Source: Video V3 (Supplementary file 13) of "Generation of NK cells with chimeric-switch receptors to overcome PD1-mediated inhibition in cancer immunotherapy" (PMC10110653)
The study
The authors engineer human natural killer (NK) cells with chimeric receptors that join the outer part of PD1 to activating signalling domains, and test how the cells respond to tumour cells with or without the PD1 ligand PD-L1.

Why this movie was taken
It belongs to a 3D co-culture test of four NK-92 lines: unmodified, signalling-deficient PD1, PD1-DAP10 and PD1-DAP12. By file order this is probably the PD1-DAP10 line (PD1 outer and membrane parts, DAP10 inside); the file has no caption, so the line, and whether the 786-O renal carcinoma target carries PD-L1, are not certain. Tumour cells express tdTomato (red), whose intensity was the readout of tumour cell survival; grey is transmitted light. Spheroids formed for 72 h from 30,000 tumour cells before 3,000 NK cells, not shown in red, were added. Single panel, IncuCyte imaging; printed clock 0 to 2 days; the methods state imaging every 4 h. Scale bar 1.00 mm; field 4.34 x 3.25 mm.

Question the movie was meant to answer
Do the spheroid and its red signal change over two days with NK cells, and if so, how, where and when?

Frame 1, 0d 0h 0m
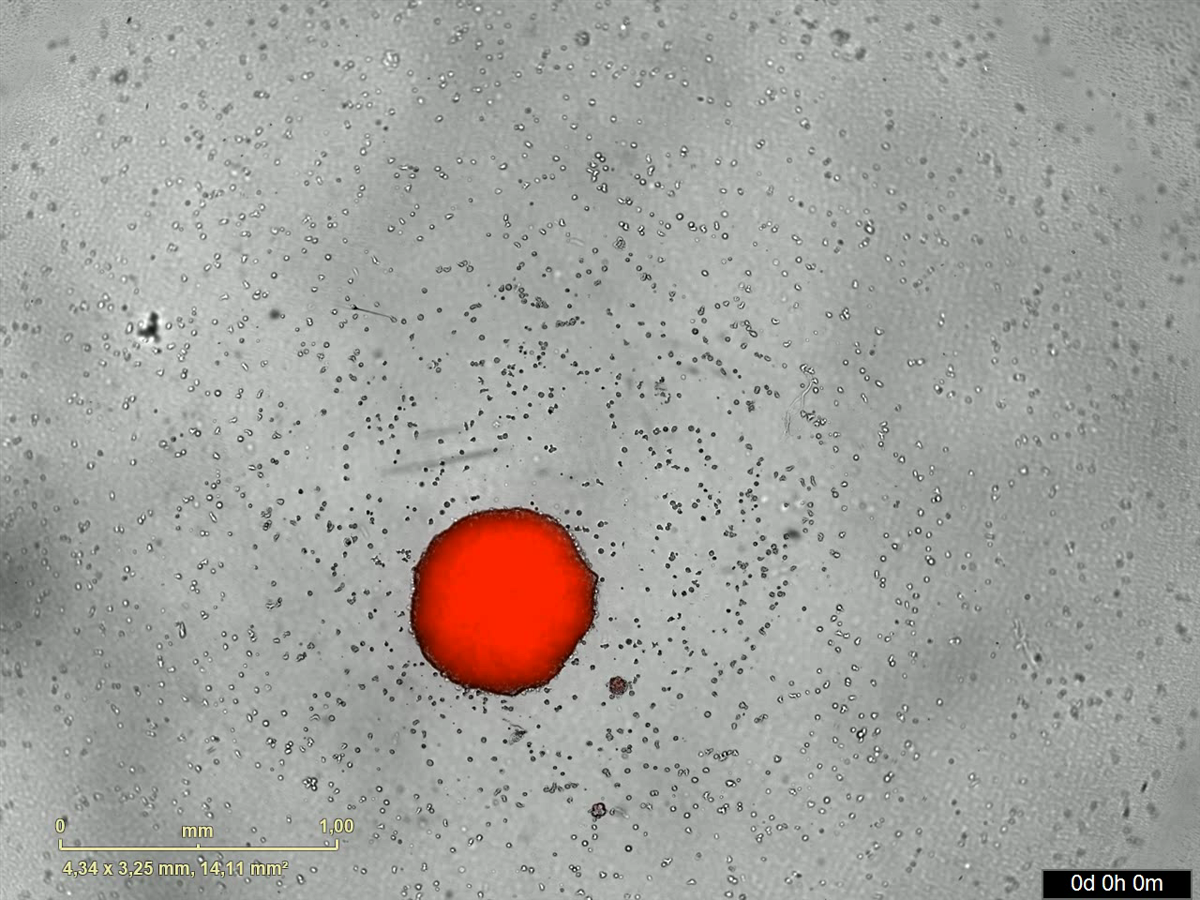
The 786-O renal carcinoma cells have packed into one cohesive spheroid about 0.65 mm across, and NK-92 cells have just been added around it. Such spheroids are held together by cell-cell adhesion and matrix, so an NK cell must first find the surface, then kill there or work its way inward. NK cells kill by forming a synapse and releasing perforin and granzymes. PD1 normally restrains them when it binds PD-L1; in the probable PD1-DAP10 line, the same binding should instead recruit PI3K and Grb2-Vav1 through DAP10 and favour attack. The experiment asks whether that conversion costs the tumour its living cells, since dying cells lose tdTomato as their membranes fail.

At this starting point the tumour looks intact: tdTomato fills a compact, nearly round mass with a sharp edge, though the signal looks saturated in the centre, so early losses there could be hidden. The small unlabelled cells, presumably NK cells, lie mostly single across the well floor, with no dense ring around the tumour. A few rounded cells sit on its rim, either early NK contacts or loose tumour cells. A tiny, weakly tdTomato-positive cluster beside it is probably tumour cells that never joined the spheroid.

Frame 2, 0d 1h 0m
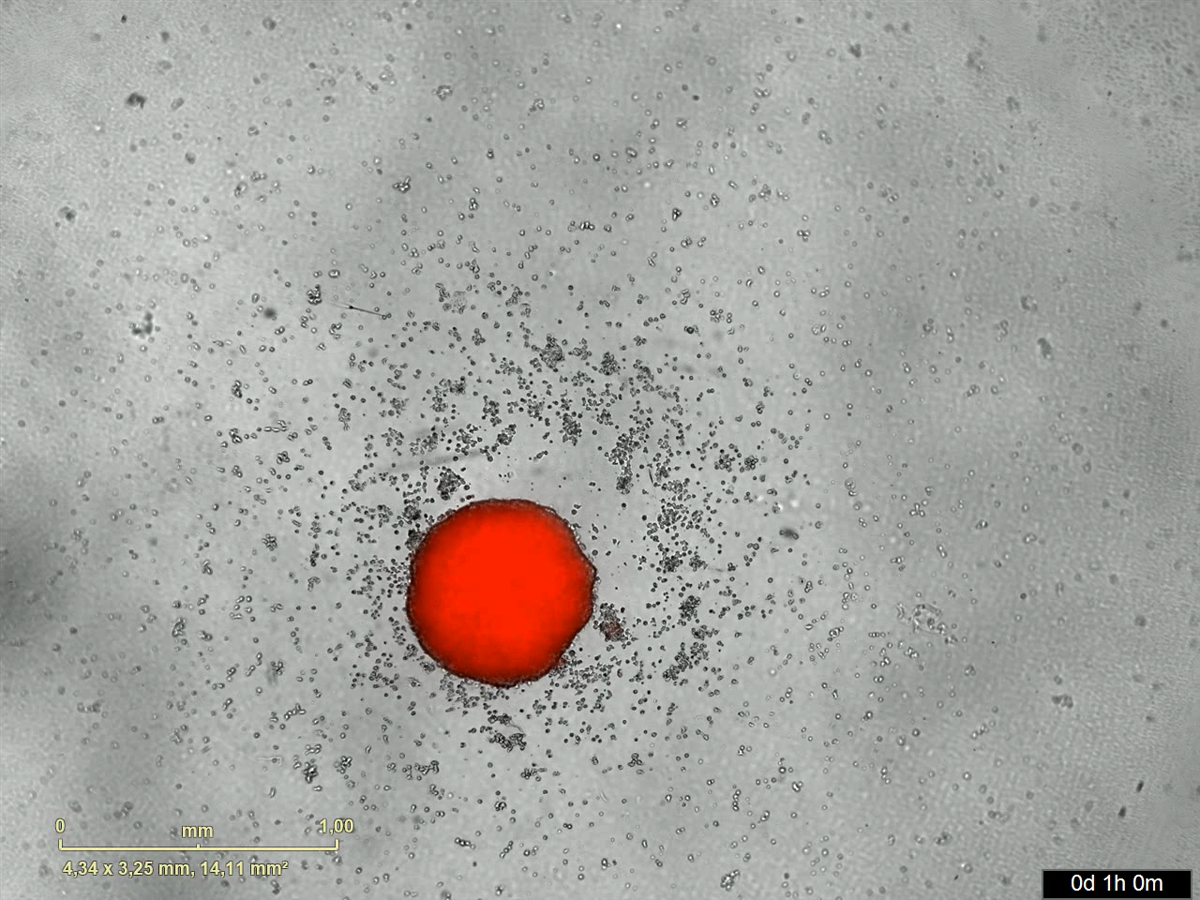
The NK cells are gathering around the tumour and sticking to each other, but the tumour has not yet visibly lost living cells. Unlabelled cells within about 1 mm of the spheroid's centre have roughly doubled and many have joined into clumps of a few to dozens, while the outer field has lost most of its cells. Most of the gain is therefore cells moving inward, with a smaller share probably still sinking at 0 h; one hour is too short for division. Many cells must have crossed several hundred micrometres, whereas primary human NK cells crawl at about 1.7 µm/min, or 100 µm in an hour (PMC4170134). Rolling down toward the well's low centre explains this better than chemotaxis. The cells form a patchy, broken ring with a nearly empty gap along part of the tumour, which also argues against strong attraction to it. NK-92 cells also clump in ordinary culture, so clumping does not prove activation.

NK cells reach the rim on some sides, where killing synapses could form. The small tdTomato-positive cluster, probably the same one, has moved about 200 µm and now lies closer to the spheroid with unlabelled cells attached; tumour cells would hardly crawl that far, so it too probably rolled. The spheroid keeps its size and tdTomato, so contact has come before any detectable killing.

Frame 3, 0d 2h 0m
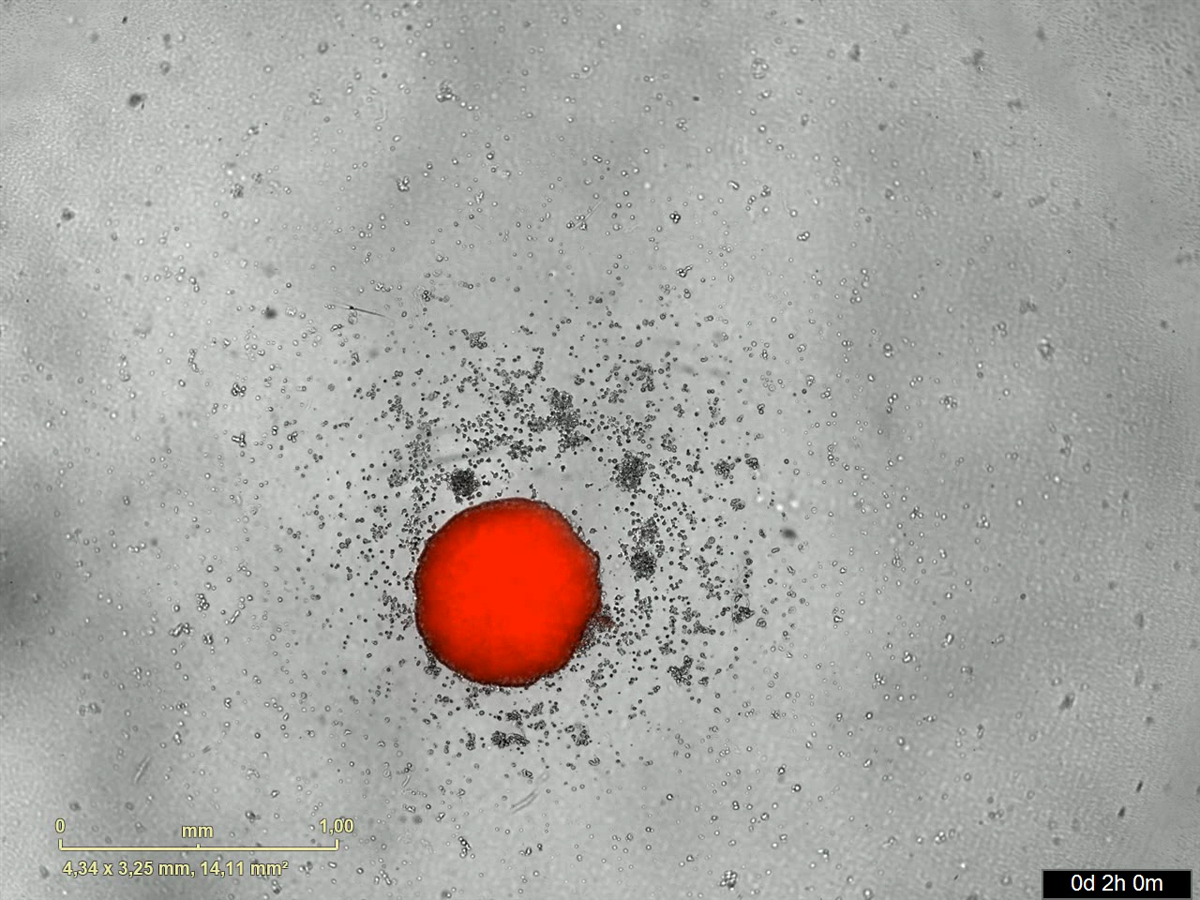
The NK cells are still sticking mainly to one another rather than to the tumour. Loose groups from an hour ago have tightened into a few dense, rounded aggregates, each probably many tens of cells, while many cells remain single. NK cells crawl and adhere through integrins such as LFA-1 binding ICAM-1, so chance meetings probably grow into clumps that then round up as their cells maximise contact. This could delay killing, because cells buried in an aggregate cannot touch the tumour. The aggregates stand off from the spheroid, and the sparse zone along part of it persists, so there is still no sign of strong directed recruitment.

The small tdTomato-positive cluster now touches the spheroid's rim with unlabelled cells around it. Both bodies shifted slightly toward each other, so drift could explain the meeting, and adhesion may now hold them. The spheroid keeps its size, smooth edge and tdTomato, so two hours of co-culture have caused no detectable tumour loss.

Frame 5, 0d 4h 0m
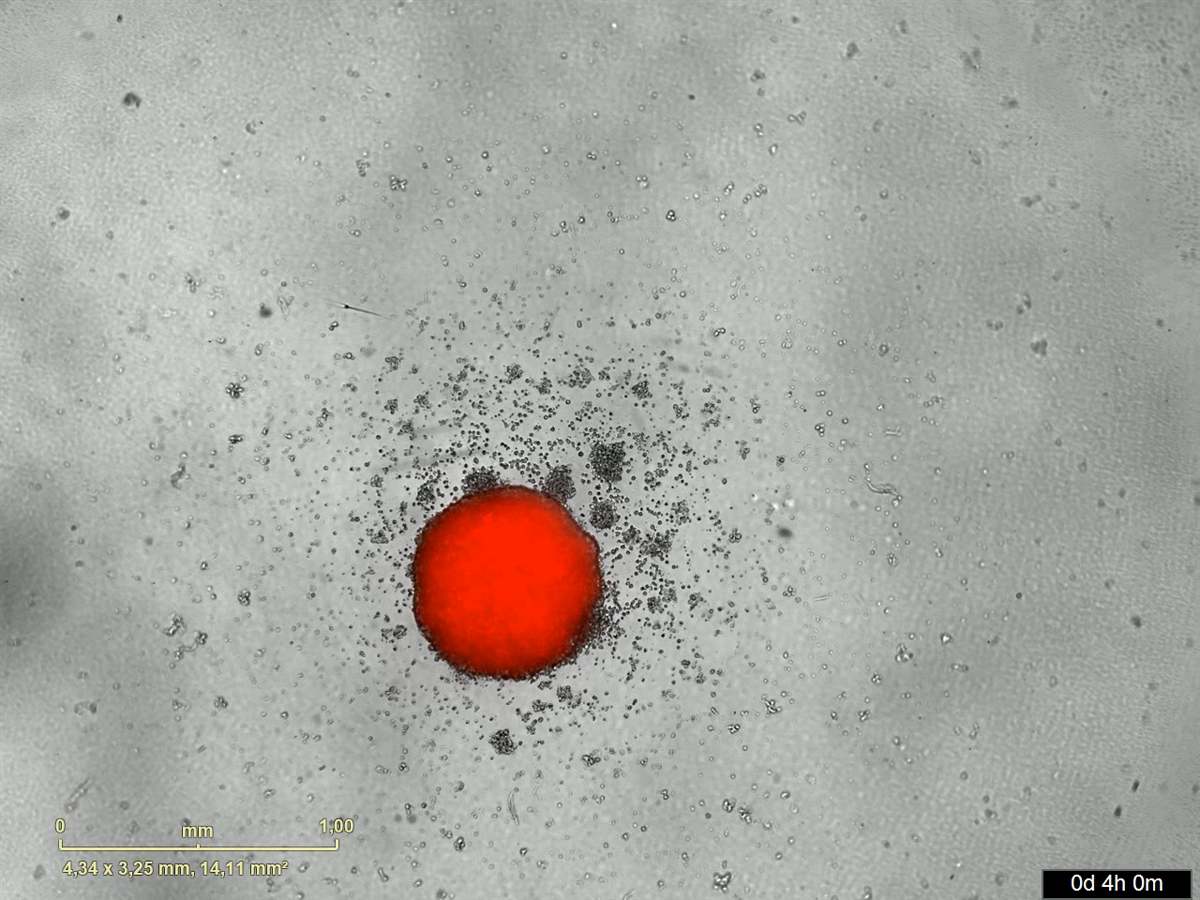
The NK cells have now brought their aggregates onto the tumour, so many more of them are positioned to attack. Two dense clumps that stood clear of the rim an hour ago now press against it, a third has moved closer, and another remains just outside. This narrows the sparse zone seen earlier. The spheroid also shifted tens of micrometres toward the clumps, so drift and the well's curvature may account for part of the meeting. Crawling, or chemokines released by cells already engaged, could add to it. Only cells at a clump's tumour-facing edge can form synapses at first.

NK cells also pile up where the small tdTomato-positive cluster joined the rim. Its signal is no longer distinct there, which could mean killing, merging with the spheroid, or masking by overlying cells. The main mass has not shrunk or lost visible tdTomato; the rim looks darker mainly where unlabelled cells collect, so this is not clear evidence of tumour death.

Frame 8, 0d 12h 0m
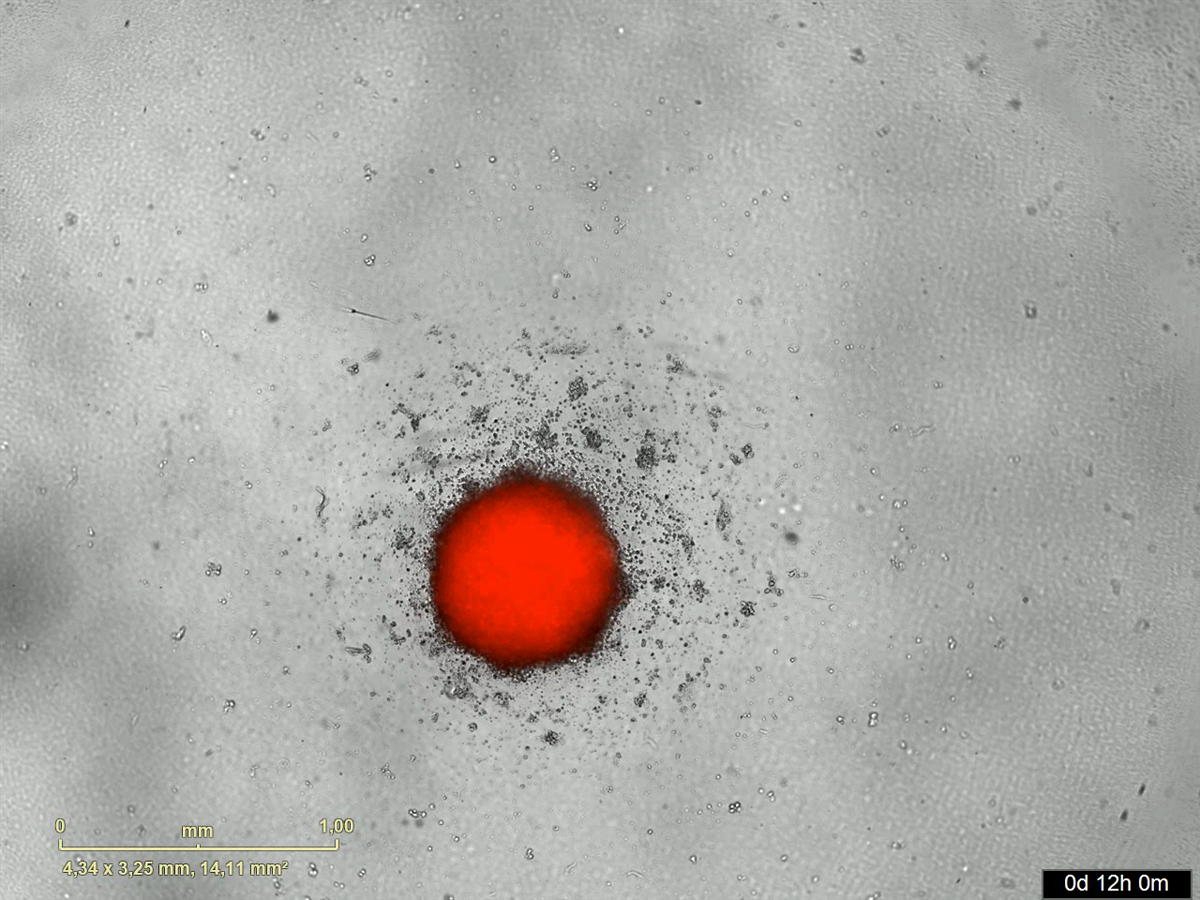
The tumour surface is now under contact from all sides, and this is the first change compatible with killing at the rim. NK-cell clumps first merged and flattened against the spheroid over about two hours. Between 6 and 12 h, the distinct clumps at the rim disappeared into a dark, ragged coat around nearly the whole tumour. Their cells probably spread over the surface as adhesion to tumour cells began to rival adhesion to each other, which would free buried NK cells to form synapses.

Fine particles, smaller than the earlier cells, now surround the rim. They could be fragments of tumour cells killed by perforin and granzymes, but dying NK cells would also shed debris. tdTomato fades more gradually at the edge, suggesting surface cells are loosening or dying, although overlying NK cells or slight defocus could also blur it. The tdTomato-positive area, after swelling by a few per cent in the first six hours, is back near 0.66 mm across and total signal has dipped about 7% since 6 h. Companion wells with other NK lines show similar particles and dips of about 4 to 8% at this time, so neither yet singles out killing here. Any loss is still shallow, with no visible collapse of the interior.

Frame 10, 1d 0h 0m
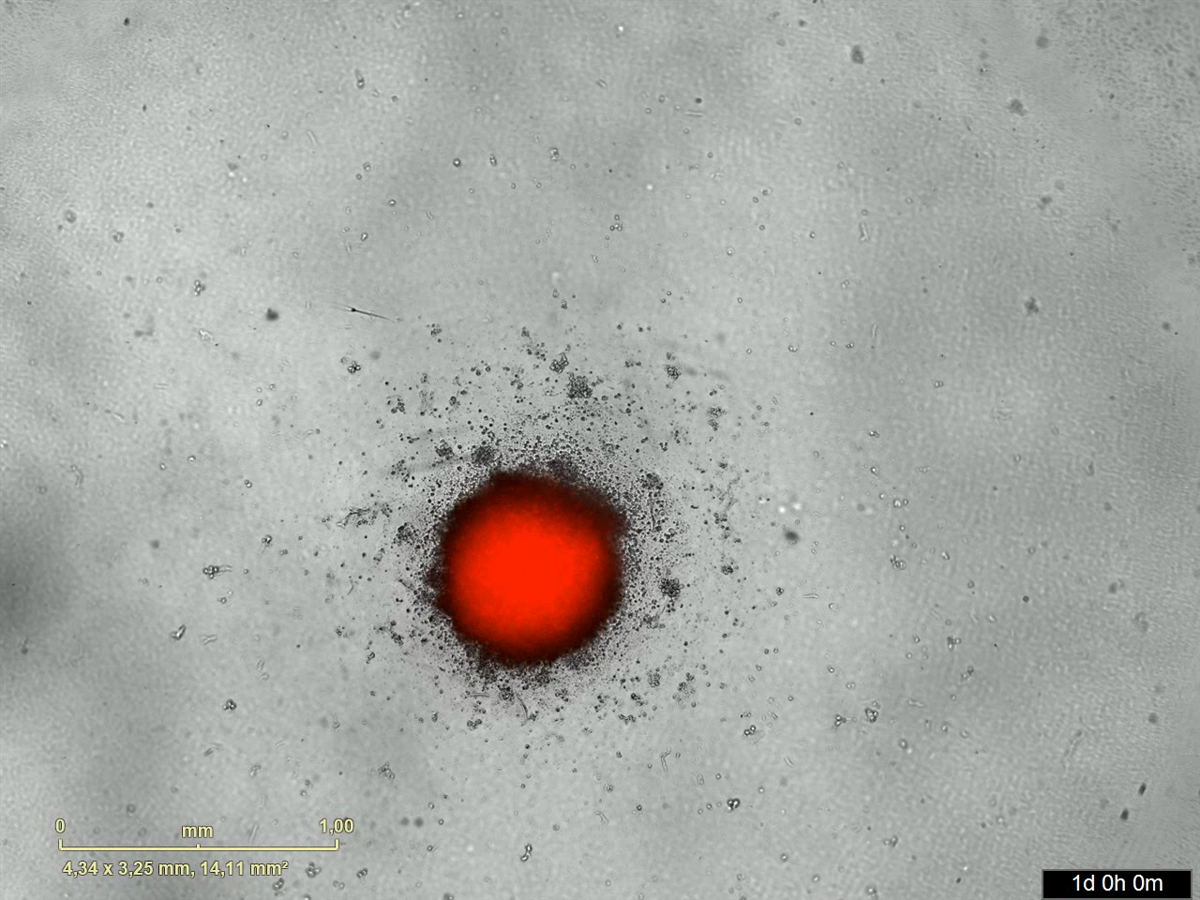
The tumour is now losing tdTomato from the outside inward, the strongest sign so far of NK killing. Since 12 h a dim shell has widened around the spheroid, and the brightly tdTomato-positive core has narrowed from about 0.62 to 0.54 mm. The loss was already clear by 18 h on the side where NK clumps were most crowded and has gone deepest there, about 70 µm against roughly 30 µm on most other sides, probably several cell layers. That match favours contact-dependent killing, whereas starvation would usually hit the centre first. Total tdTomato is down by about a fifth from the start, but two of the three companion wells, also with NK cells, are down by 10 to 13% without such a shell, so part of the fall may not be killing.

The outer outline has not shrunk and has even grown slightly, so dying cells probably leak tdTomato as perforin and granzymes breach them, while their remains stay held by matrix and neighbours. NK cells entering or covering this layer could add bulk and mask some signal. The edge has become ragged and fine particles crowd closer around it, consistent with fragmenting cells, though the dead cell type cannot be told. The still-saturated core could hide deeper losses, but most of the tumour evidently survives.

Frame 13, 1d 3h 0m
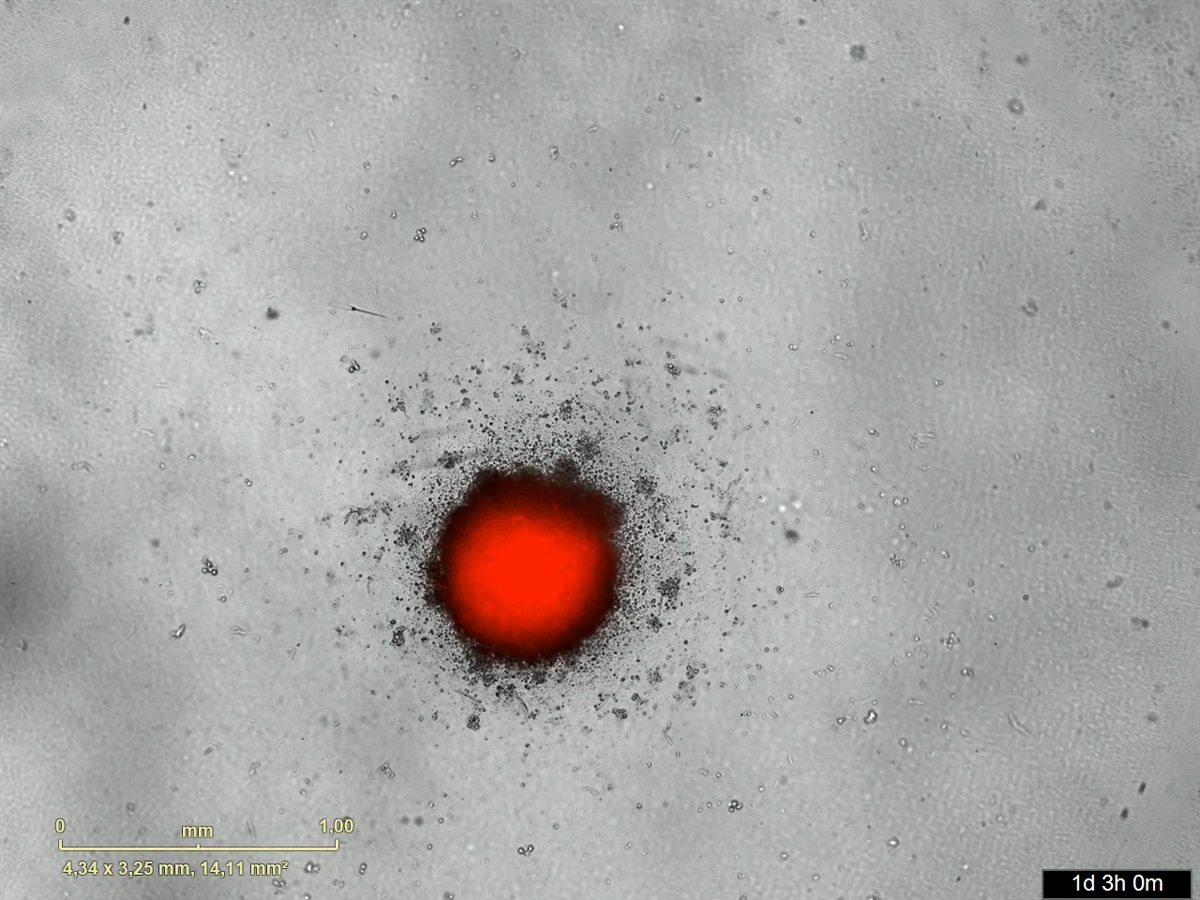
The NK cells are still on the move a day in, and the tumour keeps losing living cells, somewhat faster on the side they crowd most. There and along the adjoining flank the dim shell has deepened by about 15 to 25 µm in three hours, while tdTomato on the far side has retreated by roughly 10 µm or less. Brighter specks at this receding border are probably single surviving tumour cells among dead or dying neighbours.

One NK aggregate beyond this side has travelled about 200 µm toward the tumour, advancing every hour at roughly 1 µm/min, and now sits just off a dark lobe at the rim. Such steady progress is consistent with crawling cells drawn by chemokines from engaged NK cells, although sliding down the well's curve could do the same. A nearby clump instead drifted along the rim and another stayed put, so attraction is not uniform.

The dark lobes on the rim have thickened, so overlying NK cells may mask part of the tdTomato loss. The bright core remains mostly intact.

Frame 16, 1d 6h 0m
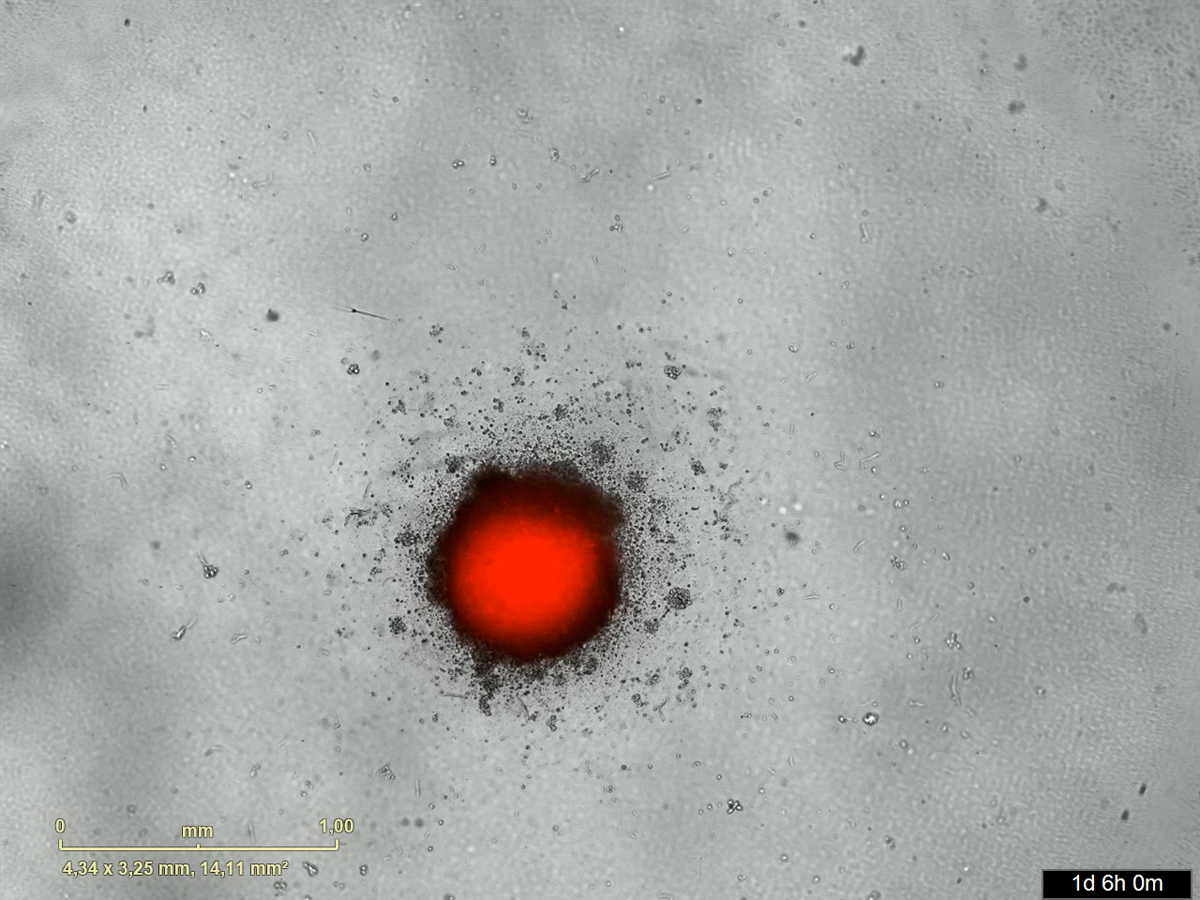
The tumour keeps losing living cells from the outside in, now on every side but fastest along the NK-crowded one. There tdTomato has retreated about 15 µm in three hours, leaving only scattered brighter cells in the deepened shell, against about 5 to 10 µm around most of the remaining rim; the shell has also widened along the adjoining flank. The bright core has narrowed to about 0.5 mm while the dark outer outline barely changes, so dead or dying cells probably remain in place, with NK cells among or over them. Killing one layer at a time would look like this, because NK cells must kill or crawl past surface cells to reach the next. The core may still shelter tumour cells.

NK aggregates behave differently from one another. A lobe on the rim has flattened against the tumour, and a clump opposite has moved inward to join cells at the rim. The aggregate that had been advancing stopped short and slid sideways, while another rounded up and moved about 60 µm outward. This weakens the earlier suggestion of steady chemotaxis and favours local crawling and adhesion.

